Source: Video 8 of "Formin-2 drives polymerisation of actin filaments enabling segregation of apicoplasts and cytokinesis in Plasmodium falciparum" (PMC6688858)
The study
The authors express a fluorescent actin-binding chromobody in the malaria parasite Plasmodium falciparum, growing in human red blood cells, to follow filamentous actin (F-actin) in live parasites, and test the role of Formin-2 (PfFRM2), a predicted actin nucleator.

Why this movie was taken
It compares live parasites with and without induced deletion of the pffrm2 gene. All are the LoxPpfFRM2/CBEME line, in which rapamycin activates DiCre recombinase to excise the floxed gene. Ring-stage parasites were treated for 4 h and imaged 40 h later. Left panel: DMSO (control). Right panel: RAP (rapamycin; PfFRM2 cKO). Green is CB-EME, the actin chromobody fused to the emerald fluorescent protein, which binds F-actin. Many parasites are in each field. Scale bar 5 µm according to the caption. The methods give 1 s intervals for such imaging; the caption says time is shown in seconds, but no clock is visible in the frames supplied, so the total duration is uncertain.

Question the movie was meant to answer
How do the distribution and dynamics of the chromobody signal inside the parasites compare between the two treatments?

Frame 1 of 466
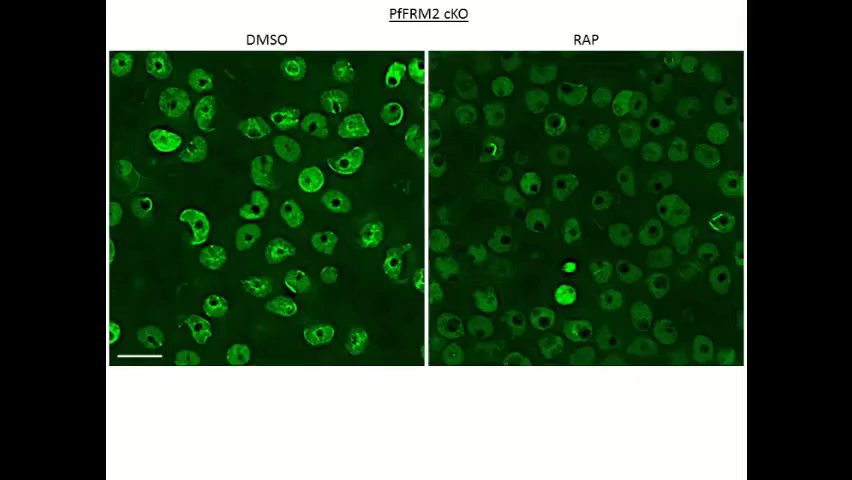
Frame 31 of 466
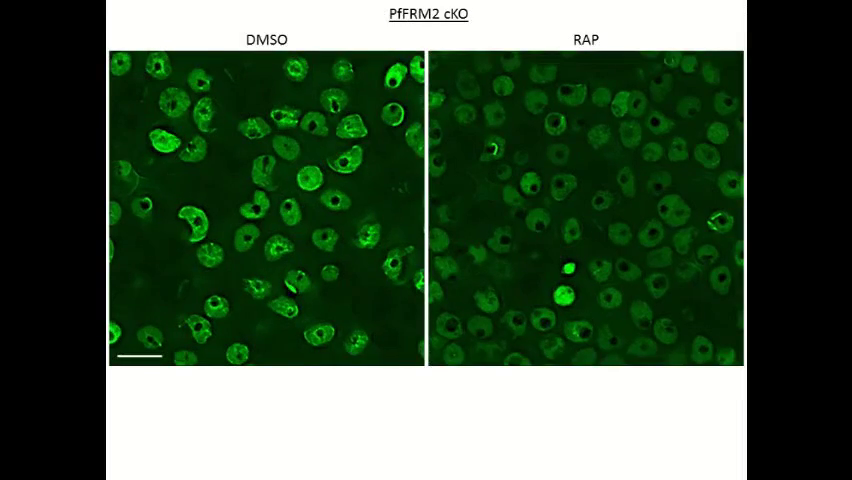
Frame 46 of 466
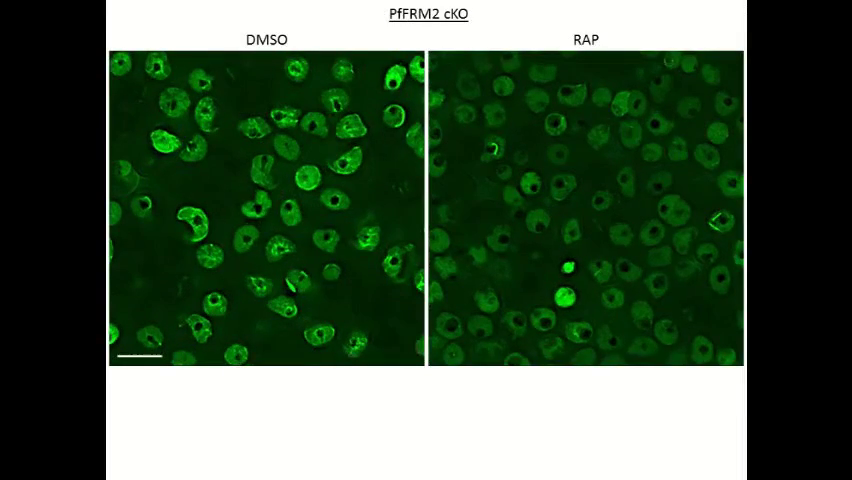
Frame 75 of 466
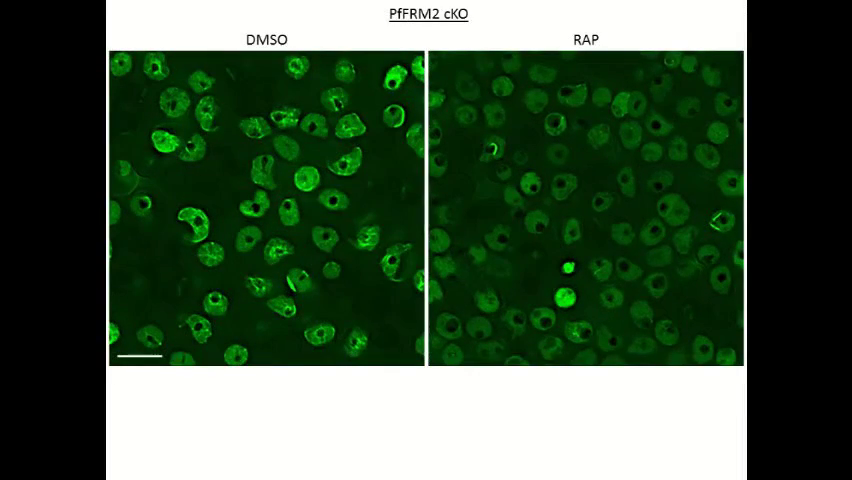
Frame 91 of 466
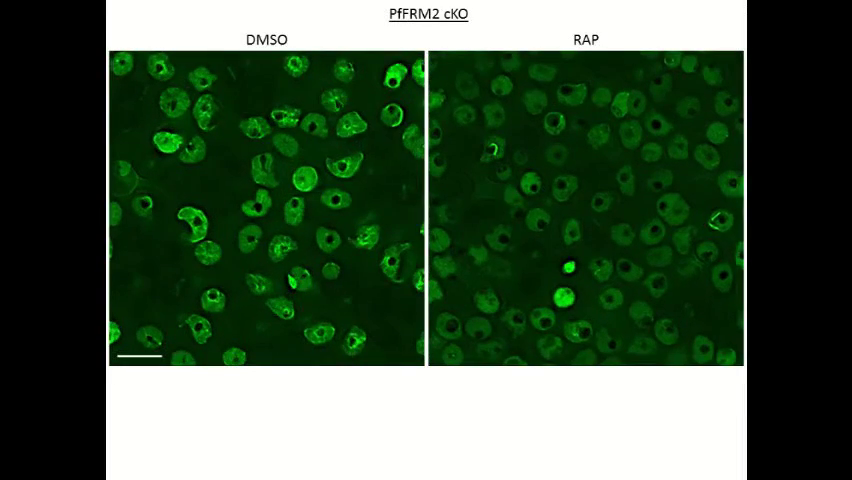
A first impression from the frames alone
A cortical F-actin patch widens and narrows repeatedly at nearly constant length and at a fixed site. The bar widens into a wedge by 91, is nearly three times as wide at about 122-136, is a thin bar again at 287-318, and widens again from about 376. The separate arc and the vacuole in the same cell keep their places, so simple whole-cell rolling fits poorly. A tilting sheet should look dimmer when seen face-on, yet the broad form still looks bright, apart from a dimmer spot in its middle. Inference: reversible splaying and bundling of a cortex-attached array, perhaps with filaments added, is a real rival to tilting. I see no second patch that cycles like this in the field.

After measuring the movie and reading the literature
Actin plate changes apparent width in turning parasite
In one malaria parasite a bright actin bar looks thin, then broad, then thin again while the whole parasite turns, so a tilting plate is the likeliest reason, but the tilt itself is not proved and real spreading of the actin is not excluded.

What cannot be settled comes first. No volume or membrane marker exists for this movie, and my one independent test for rolling, whether cytoplasm texture changes with patch width, was negative (p 0.21 to 0.79). Everything below rests on one cell in one movie.

In the control panel a late-stage malaria parasite carries a bright actin bar on one edge, opposite its pigment vacuole and a small actin arc. The first reader saw it widen and narrow at constant length and fixed site, and proposed splaying and re-bundling.

The width change is real. Over 31 true acquisitions, about 31 s at the stated interval, width goes from 2.9 to 8.1 px, back to 2.5 px, then to 4.8 px, while length stays between 12 and 16 px. That is one full cycle and one weak one.

The fixed-site claim is wrong. The bar turns through 34 degrees, and vacuole and arc turn with it (r = 0.98 and 0.97). This parasite is turning in the image plane; that is shown. Rolling out of the plane is inferred. The bar-vacuole distance shortens when the bar is broad, and a roll of about 27 degrees fits with a plate as broad as the bar is long. The vacuole almost vanishes at one of the broadest views. But the vacuole does not follow width step by step, and the arc gives no matching roll angle.

Summed signal doubles with width, as assembly would predict. A simulated rigid disc does the same when its edge-on brightness is clipped; unclipped, it rises at most 28 percent. The patch peak barely follows bleaching, which suggests compressed display, though slow loss of bound probe would look alike. Most movement is at the inner edge, as splaying predicts, yet the outer edge also shifts outward.

I put a tilting plate at about 60 percent and real spreading at about a third.

The paper does not describe the event. Figure 5C is a still of this field and Figure 5G shows another control schizont with an edge bar, neither commented on. Super-resolution schizonts include thick actin bars or loops. The nearest known result is the source paper's own: peripheral actin changing within seconds in younger parasites. I saw no repeat in 4 movies, checked by sampled frames, or in 8 other cells. Searches found no matching report.

Verdict: a real change in appearance, more likely a viewing effect than remodelling, with the cause untested. Low interest.

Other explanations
1. Inward splaying and re-bundling of a cortex-anchored array, with or without added filaments, in a cell that also turns. About 33%. For: sum rises 2-fold and mean holds; the inner edge does most of the moving (-0.80 px per px of width, outer +0.20); centroid-vacuole shortening is also expected; cytoplasm texture does not track width. Against: the outer edge moves away from the vacuole (slope +0.20, r 0.84; blur could add to it); vacuole fading is left unexplained; the in-plane turning shows the cell is not fixed.
2. Focus drift or stage movement alone. About 6%. For: some neighbours change view too, and focus change could fade the vacuole. Against: it does not turn bar, vacuole and arc through 34 degrees within one cell.
3. Codec, bleaching or threshold artefact. About 1%. Against: reverses over many acquisitions and is plain by eye in medians of held frames.

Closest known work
PMC6688858 (source, opened): nearest; same movie and probe, reports peripheral F-actin accumulations changing within seconds in trophozoites. Left as new, if the change is real actin remodelling: width cycling of a large edge plate in a late-stage parasite.
PMC10439200 (opened in passages): P. falciparum formins; actin chromobody at merozoite tips, bundles at gametocyte tips; no cycling patch in those passages.
PMC5375643 (opened in passages): Toxoplasma chromobody network that collapses and re-forms in replication; other organism, place and timescale.
PMC6372287 (not opened, abstract only): three formin-specific F-actin centres in Toxoplasma.
Six searches found no report of a widening patch.

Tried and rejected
Counter-results first: the texture test for roll was negative in all four versions (p 0.21-0.79), so it does not support rolling; its power was not checked with a known rolling cell. Vacuole darkness as a roll gauge is only suggestive (shift p 0.27; step changes n.s.). The arc roll fit is no better than a line. Rest-of-cell signal falls as width rises (rho -0.80); discarded because the patch mask covers more of the cell when broad, though transfer of probe into the patch would look the same. Sum against width was rejected as a deciding test because a clipped tilting disc also gives a rising sum. First segmentation failed (redone); far-edge trace in a check caught the arc (redone); crop in a check missed the cell. No second cycling patch in 8 other cells or 4 movies.

